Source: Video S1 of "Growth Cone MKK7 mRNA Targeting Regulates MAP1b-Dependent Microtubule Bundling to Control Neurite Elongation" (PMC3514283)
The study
The authors use N1E-115 neuroblastoma cells, a neuron-like line that grows neurites when starved of serum and replated on laminin, to study mRNAs located in neurites and the kinase signalling, including Jun N-terminal kinase (JNK), that acts during neurite outgrowth.

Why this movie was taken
To follow JNK activity directly in single living, differentiating cells. Left panel ("JNK AR"): a cell expressing JNKAR, a FRET-based reporter of JNK activity that is itself cytosolic and can diffuse. Right panel ("JNK AR T-A"): a different cell expressing the T/A mutant reporter, which cannot be phosphorylated and serves as control. Colour shows the FRET emission ratio, not the amount of probe: warm colours are high and cold colours are low. The cells have a soma and neurites, which may end in a growth cone. The printed clock is in hours:minutes and runs from 00:00 to 01:00 over 31 frames (about 2 min per frame, if evenly spaced). Scale bar 25 µm.

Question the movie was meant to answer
How is the reporter signal distributed within a differentiating cell, does it change over time, and how does it compare with the control reporter?

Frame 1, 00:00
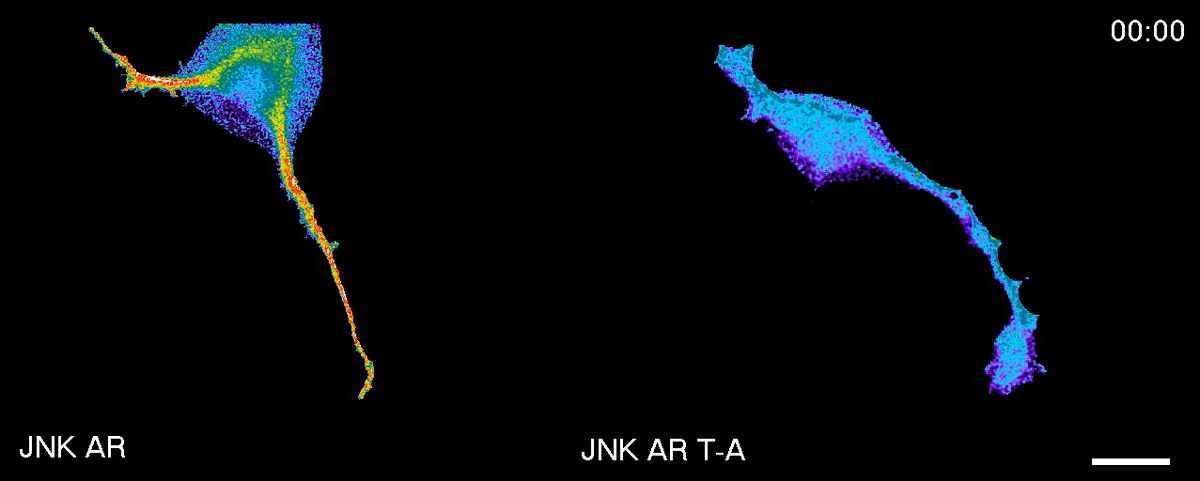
A differentiating N1E-115 cell must keep distinct signalling states in one continuous cytoplasm, with a soma that supplies material and neurites that extend and stabilise. In other neurons, JNK, switched on by the kinases MKK4 and MKK7, phosphorylates microtubule regulators that support neurite growth as well as nuclear targets. JNKAR changes FRET when JNK phosphorylates it and phosphatases reverse this, so its ratio reports the local balance of the two. Because the probe diffuses, a lasting difference between regions would require phosphorylation and dephosphorylation to keep pace with mixing. The hour of imaging tests whether such a difference holds.

At the start, JNK activity already looks polarised. The JNKAR ratio is high along both neurites, intermediate in an arc through the soma joining their bases, and low in the rest of the soma, so activity seems to fall off where the neurites enter the cell body. The T/A cell also has a soma, neurites and a growth cone, yet its ratio stays low throughout, which suggests that the contrast depends on phosphorylation rather than on thin geometry alone. Its faintly higher strip along one side, and the low values at the thin margins of both cells, are probably ratio artefacts. One cell per reporter limits the comparison.

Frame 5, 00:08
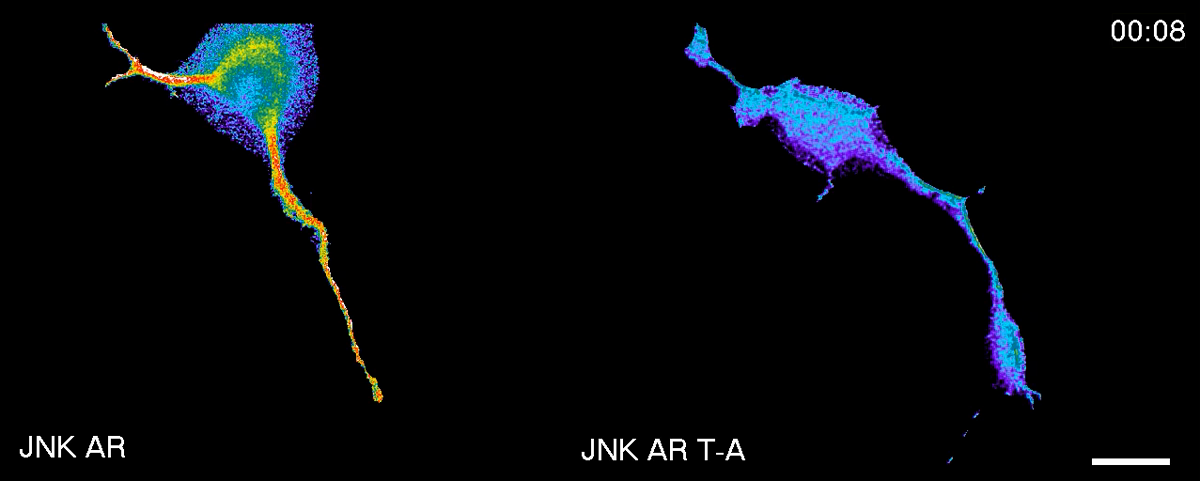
The JNKAR cell holds its JNK gradient while its shape changes. Over 8 minutes both neurites stay high and most of the soma stays low, and the short neurite's strongest stretch rises to the top of the scale by 00:02 and stays there. A soluble protein of this size would probably spread tens of micrometres in that time, so the persistence favours continual phosphorylation in the neurites with phosphatases resetting the probe in or near the soma, though slow exchange at the neurite bases could help; models of separated kinase and phosphatase predict such gradients (PMC2654021). The soma shifts about 3 µm toward the short neurite, and the long neurite kinks partway along its shaft, probably as this movement feeds in slack. It keeps its high ratio although its tip barely advances, so high JNK activity here does not mean rapid elongation.

The T/A cell provides a useful test of geometry. Its short neurite narrows from a broad stalk to a thin process with a small swollen end, its growth cone narrows, and a fine filament grows from the soma within 2 minutes and persists, probably through actin and adhesion remodelling. Most thinned stretches rise only faintly in ratio, but a narrow strip on the shaft's convex edge reaches values like JNKAR's soma arc by 00:08. Thinness or misaligned channels at a moving edge can therefore add signal, yet do not reproduce JNKAR's broad, higher neurite ratio.

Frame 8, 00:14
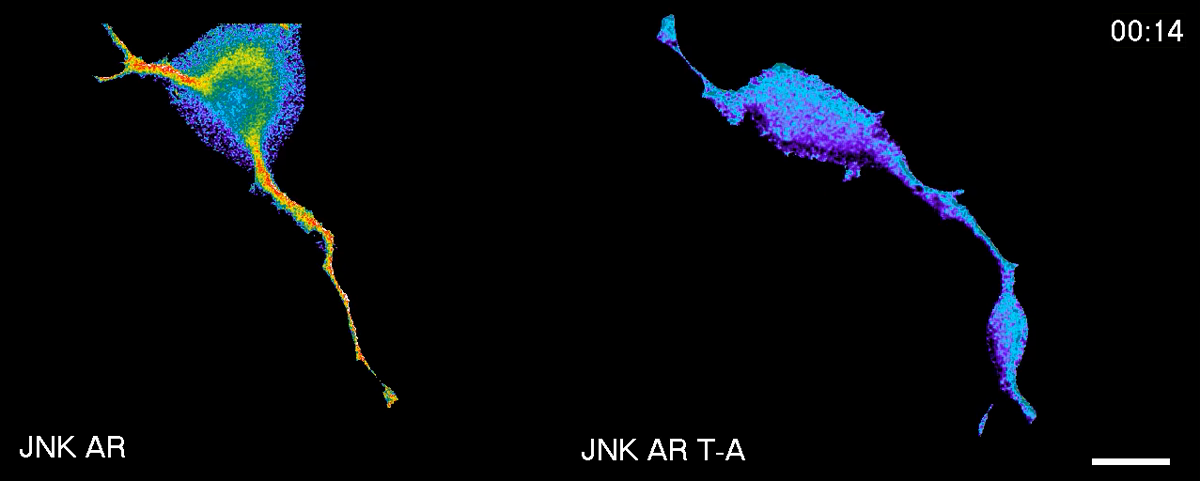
The JNKAR cell keeps JNK activity compartmentalised while its soma moves. The cell body shifts about 5 µm toward the short neurite, carrying the base of the long neurite with it and sharpening that neurite's kink, probably as the pull of its processes on the soma becomes unequal. The neurites stay high, the arc through the soma stays intermediate and the surrounding soma stays low, as expected if phosphorylation and dephosphorylation remain balanced locally. The long neurite's tip creeps forward a few micrometres and becomes a small swelling on a very thin link, probably through local actin and adhesion remodelling. Its ratio is mixed and somewhat below the shaft's peaks, so the highest activity is not confined to the advancing end. The short neurite's strongest stretch eases from the top of the scale, while the soma's typical ratio holds and the long neurite changes little. This looks more like a local shift in the kinase–phosphatase balance than a cell-wide fluctuation, although a thin process gives a noisy ratio.

The T/A cell draws its short neurite into a longer thread and withdraws most of the soma filament, making that filament a transient protrusion. Its whole-cell ratio dips and recovers. Its thread stays low, strengthening the case against thinness alone producing JNKAR's high neurite ratio.

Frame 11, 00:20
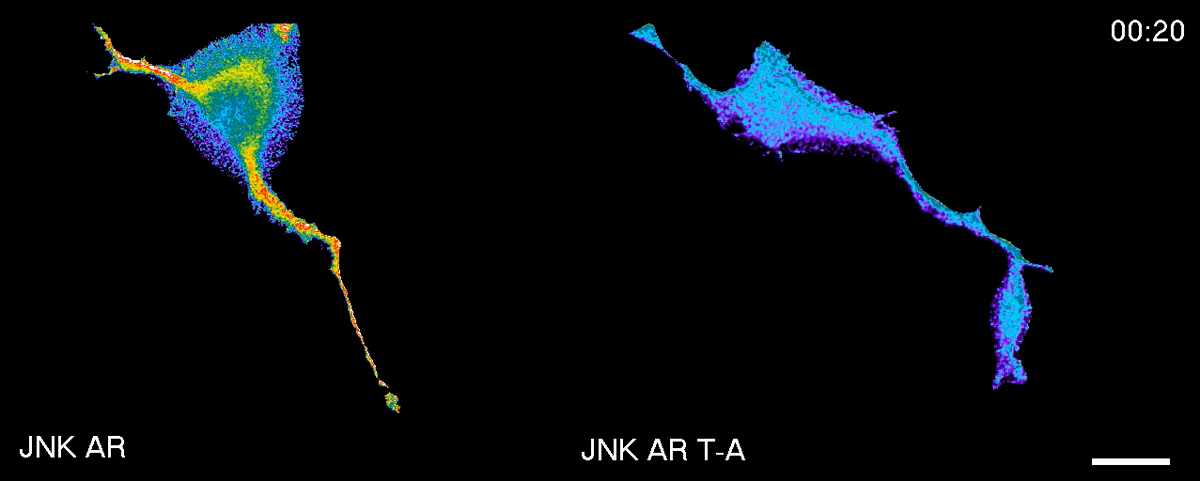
The JNKAR cell maintains its JNK gradient, and the short neurite partly recovers its peak activity. Parts of that neurite return to the top of the scale from 00:16 to 00:20, offsetting some of the earlier easing without regaining the extent seen at 00:08. The soma keeps its pattern, so the kinase–phosphatase balance probably shifted within the neurite rather than across the cell. The soma moves another 3 µm or so, now mainly toward the long neurite's base. This brings more of a small high patch near the soma's cropped edge into view, so its apparent enlargement need not mean rising activity; it may mark the base of another process. The long neurite's thin distal shaft straightens between its bend and a nearly stationary tip, probably as actomyosin tension takes up slack against adhesions.

The T/A cell remodels more: its soma pushes out a blunt peak, the growth cone's far end withdraws roughly 10 µm and a spike grows near the cone's base. Its ratio dips at 00:18 and recovers throughout the cell, as expected from measurement fluctuation, and never approaches JNKAR's neurite values. Motility and shape change alone therefore do not reproduce the JNK signal.

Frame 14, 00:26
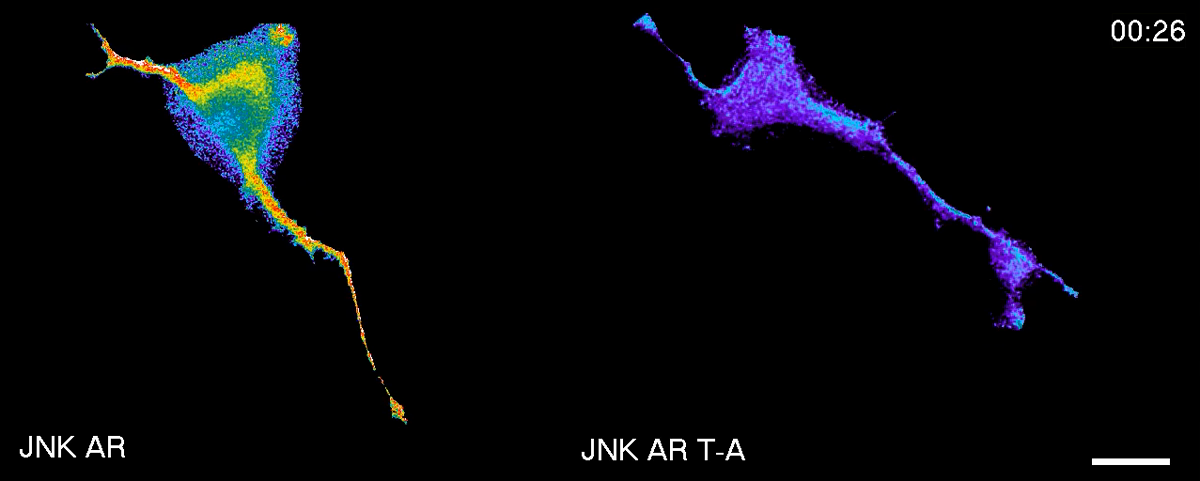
The JNKAR cell keeps its JNK gradient while its long neurite advances again. The tip gains about 4-5 µm, and the bend shifts outward and opens slightly, probably as traction at the tip pulls on the shaft. The tip swelling, earlier mixed in ratio, now approaches shaft values from 00:22 onward. JNK activity may therefore have risen there, or phosphorylated probe may have arrived from the shaft, although so thin a structure gives a noisy ratio.

The T/A cell redirects its neurite. The growth cone's far end withdraws nearly 20 µm and its body gathers near the base, while the side spike extends by about 10 µm and the shaft straightens. Actomyosin contraction and weakening adhesion on one branch, with actin-driven protrusion on the other, would explain this. The control ratio drops, partly recovers and drops again across the whole cell, so it reflects measurement fluctuation; even major growth cone remodelling does not produce JNKAR's neurite signal.

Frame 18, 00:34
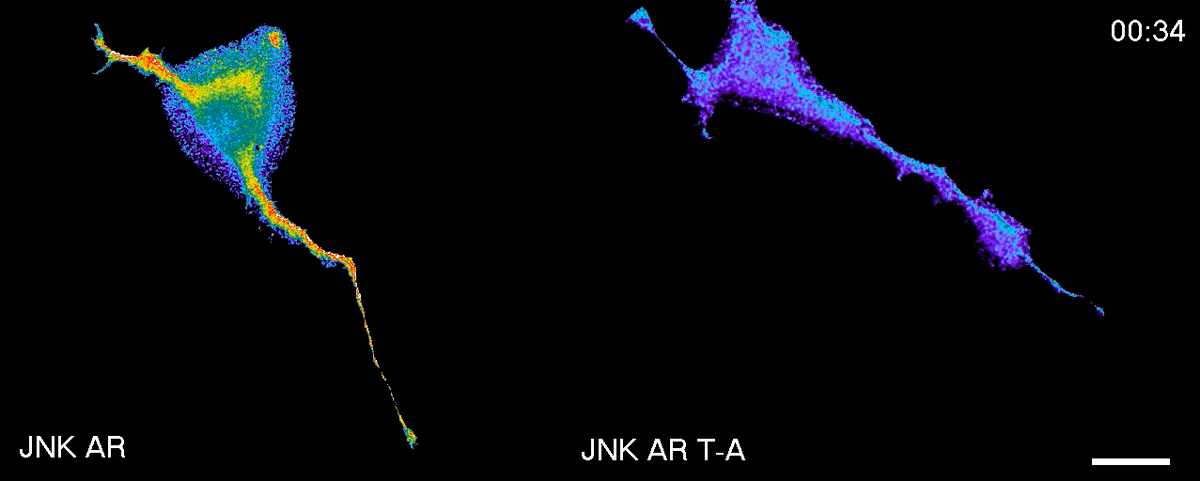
The JNKAR cell extends its long neurite without a matching rise in JNK activity at the tip. The tip advances steadily by about 8 µm, roughly 1 µm per minute, while its ratio falls from 00:28 to below that of the thick proximal shaft. The very thin stretch behind it also reads lower, so either activity falls along the whole advancing end or the signal there is too weak for a reliable ratio. The rise noted at 00:26 was therefore transient or noise in a tiny structure. Phosphatases may dominate at this tip, but elongation evidently does not need peak JNK activity there. The thick shafts stay high and the soma keeps its arc. The short neurite thickens along its middle and remains high although its peaks ease, so the high signal is not confined to thin segments.

The T/A cell completes its branch choice: the growth cone absorbs its retracting lobe by about 00:30, and the side spike lengthens by about 10 µm into a thin process. The short neurite pulls straight, probably under tension, as the soma sends out a new spike nearby. The control ratio climbs across the cell to 00:32, then drops, still far below JNKAR's neurite values.

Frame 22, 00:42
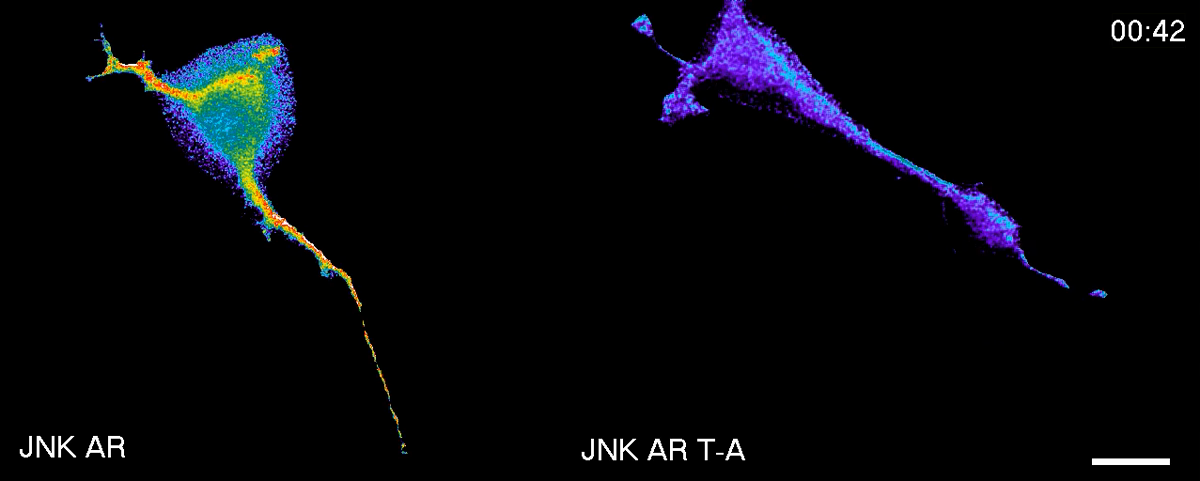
The JNKAR cell keeps JNK activity polarised while its long neurite reaches the edge of the imaged field. The tip gains about 2 µm more and meets that edge by 00:38, so what it does next cannot be followed. Its swelling, cut off by the edge, falls in ratio to values like the low soma by 00:40, extending the earlier decline: the leading end can carry a far lower signal than the shaft behind it, through local phosphatase activity or a noisy ratio in little probe. The swelling has gone from view by 00:42, and it may have advanced out of the field or thinned. Behind it, the proximal shaft straightens and the bend opens, probably under tension, and both thick shafts stay high. The high patch near the soma's edge lengthens toward the arc at 00:42, but no process emerges there, which weakens my earlier guess of a process base.

The T/A cell lengthens its leading thin process by about 13 µm to 00:38, then draws it back about as far by 00:42, probably because the new extension fails to anchor. A spike at its short neurite's base becomes a broad, growth-cone-like lobe, probably by actin-driven spreading, as its main neurite pulls straight and loses its side bumps. The control ratio rises, then falls across the cell. The narrow strip along the shaft edge rises again at 00:40 toward, but not fully to, the level of JNKAR's soma arc, probably because the moving shaft misaligns the two channels; JNKAR's neurite signal is higher, broader and lasting.

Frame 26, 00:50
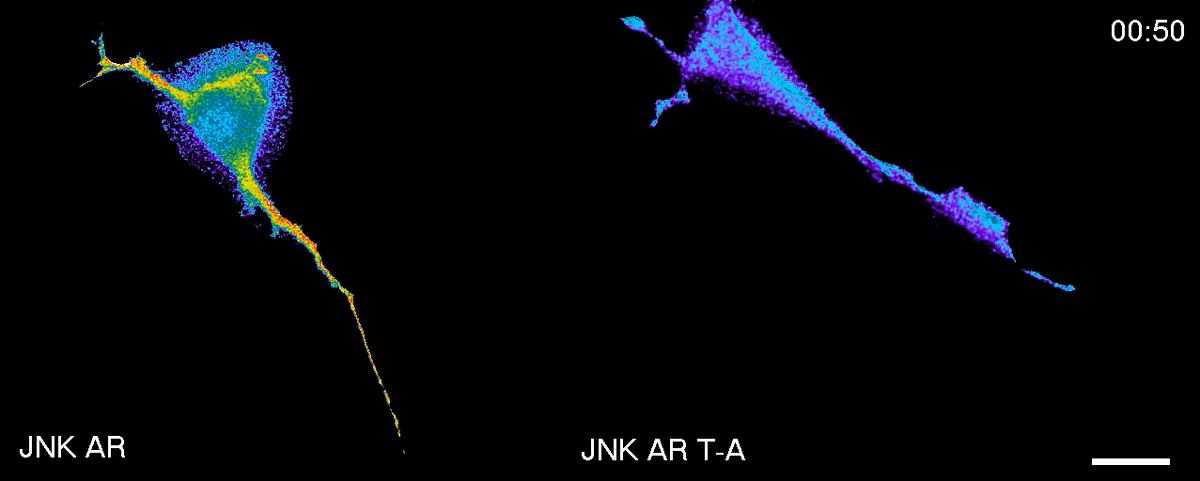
The JNKAR cell keeps its JNK gradient while the visible part of its long neurite thickens. The far end lies at or beyond the edge of the field, so tip growth cannot be judged. The thick proximal shaft gains about 6 µm as the bend moves outward, so cytoplasm, and probably microtubules, may be filling the thin distal process. The newly thickened stretch keeps a high ratio, consistent with local phosphorylation or with arriving phosphorylated probe. The top-of-scale peaks ease in both neurites and the soma arc softens slightly, while the typical soma ratio holds. Phosphorylation may be weakening in the neurites, though a slow change in the measurement remains possible; both regions stay well above the surrounding soma.

The T/A cell reverses its earlier growth. The main neurite's tip withdraws about 10 µm, the shaft narrows unevenly beside a small bulge, and the lobe near the short neurite shrinks to a thin process, probably because adhesion weakens while contraction continues. The control ratio rises across the cell by 00:44 and stays raised. The shaft-edge strip recurs through 00:48, suggesting a recurrent edge or thin-process artefact that still falls short of JNKAR's neurite signal.

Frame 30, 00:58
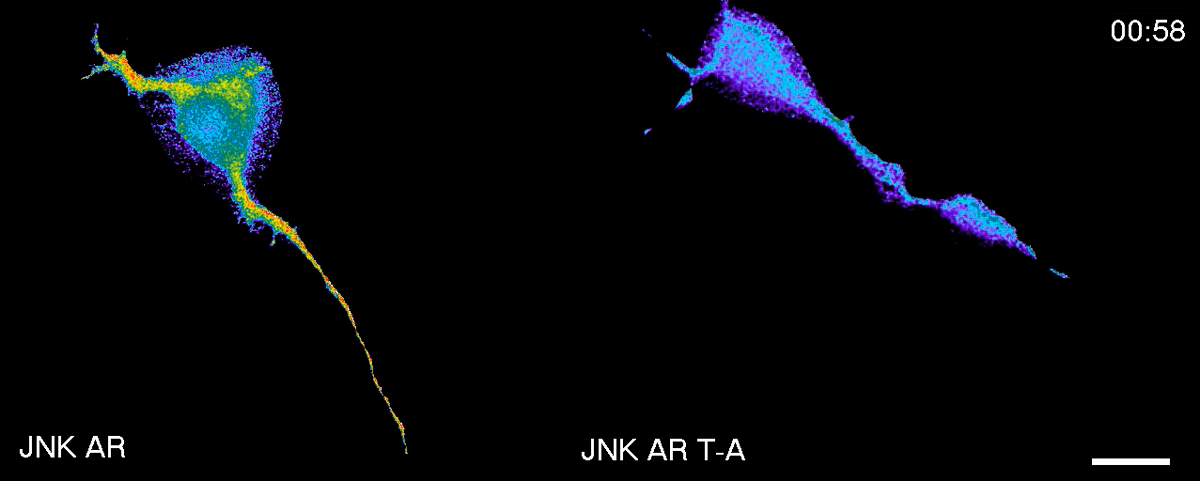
The JNKAR cell keeps JNK activity polarised through 58 minutes, long enough that diffusion alone should have blurred it, so phosphorylation in the neurites and dephosphorylation in or near the soma probably keep renewing the difference. The contrast nevertheless weakens: the highest values in both neurites ease further and by 00:58 hardly any stretch reaches the top of the scale, while the typical soma ratio holds. Falling neurite phosphorylation would explain this, but a slow change in the measurement could too. The long neurite's sharp bend disappears by 00:52 and the shaft becomes a smoother curve, probably as tension and cytoplasmic filling reshape it; its far end is too faint and too close to the field edge to show whether it grows or stays anchored. The soma edges about 3 µm farther toward the short neurite, which thickens toward its base and stays high. The patch near the soma's edge flickers, then merges into a broader, softer arc at 00:58, too late to call a lasting change.

The T/A cell keeps consolidating. Its shaft swells in place by 00:52 and pinches beside the growth cone, which slims, while both short neurites wither by 00:58, probably as adhesion fails under contraction. The shaft-edge strip persists and reaches the soma's neck, so geometry or channel misalignment may add some signal, but the broad, high neurite ratio still occurs only with JNKAR.

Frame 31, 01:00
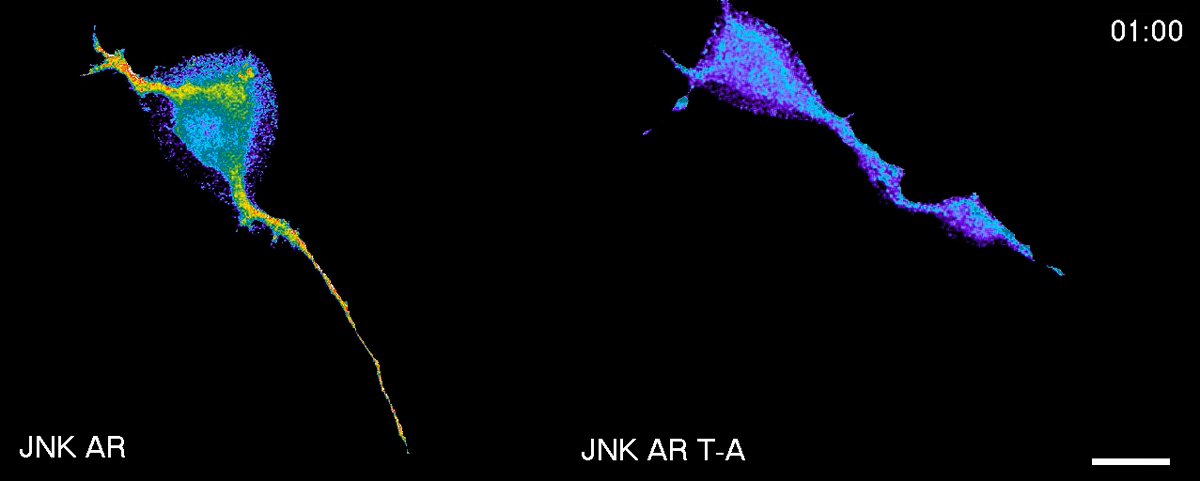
The JNKAR cell ends the hour with the layout it began with: JNK activity high in both neurites, intermediate in the arc joining their bases and low in most of the soma. The contrast is weaker than at the start, because the neurites' highest values have eased while the typical soma ratio has hardly changed. The short neurite briefly recovers a small stretch at the top of the scale near its far end, so its local balance still fluctuates. The long neurite's far end remains at the edge of the field, where its growth cannot be judged. The broadened arc persists for a second frame, still too briefly to show that activity is spreading into the soma.

The T/A cell changes little: its shaft bulge and growth cone reshape slightly, probably through continuing contraction. Its ratio falls slightly across soma and growth cone and the shaft-edge strip fades, supporting fluctuation and artefact rather than signalling.

The hour therefore favours a phosphorylation-dependent, neurite-enriched JNK signal that survives growth and reshaping, though with declining peaks. It does not show whether localised kinase, phosphatase or restricted exchange sustains the pattern, and only one cell represents each reporter.

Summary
In the JNKAR cell, JNK activity appears polarised within one continuous cytoplasm. The JNKAR ratio is high along both neurites, intermediate in an arc joining their bases and low in the rest of the soma from 00:00 to 01:00. Because the probe can diffuse, phosphorylation in the neurites and dephosphorylation in or near the soma probably renew this difference continually, perhaps helped by slow exchange at the neurite bases.

The pattern outlasts considerable remodelling. The soma shifts about 10 µm in the first 20 minutes as the long neurite kinks. The long neurite's tip advances roughly 20 µm between 00:08 and 00:38, about 1 µm per minute at 00:26–00:34, then reaches the edge of the field, so its later growth is unknown. Its thick proximal shaft moves outward and its bend is gone by 00:52. The short neurite reaches the top of the scale at 00:02–00:08, eases by 00:14 and partly recovers from 00:16, so local activity may fluctuate. Neurite peaks decline later, most clearly after 00:40, while the typical soma ratio holds.

The T/A cell remodels at least as much. It withdraws one growth cone lobe while extending a spike (00:20–00:38), then retracts and thins its processes. Its ratio remains mostly low, with cell-wide fluctuations and a narrow strip along the shaft edge that at most matches JNKAR's soma arc (00:08).

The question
The reporter is distributed unevenly in its phosphorylation state: the ratio is high in neurites and low in most of the soma. This is visible at 00:00, 00:14, 00:34, 00:50 and 01:00. The layout is stable for an hour, but its contrast is not constant: neurite peaks vary locally and end lower than they began. The T/A reporter shows no comparable neurite enrichment in any of these frames, even in thin processes, so the pattern appears to need the phosphorylation site.

For these two cells, the movie answers the question about distribution clearly. More generally it answers it only partly: each reporter is shown in a single cell, the slow decline could be signalling or measurement drift, and without JNK inhibition the T/A control cannot prove that JNK is the kinase responsible, or show what maintains the gradient.

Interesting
First, the high ratio continues into the soma as an arc that skirts a low central region, probably the nucleus. JNK activity may follow microtubules or organelles linking the neurites, or phosphorylated probe may leak inward. I am confident of the pattern but not its cause. Nuclear and microtubule markers, nocodazole and confocal ratio imaging would test this.

Second, JNK activity does not simply follow elongation: the long neurite's tip advances at 00:28–00:38 while its ratio falls below the thick shaft's, reaching low soma values by 00:40 at the field edge. JNK may support shaft stability more than tip advance. I am moderately sure, since the tip is tiny, noisy and finally cropped. Local JNK inhibition in shaft or tip, with tracking of growth in a wider field, would test it.

Third, a small high patch near the soma's edge comes into view from about 00:14–00:16 and joins the arc at 00:58–01:00, yet no process emerges after the whole edge becomes visible. It could be a local signalling site or a membrane fold. My confidence is low; z-stacks, T/A comparison and longer imaging would help.

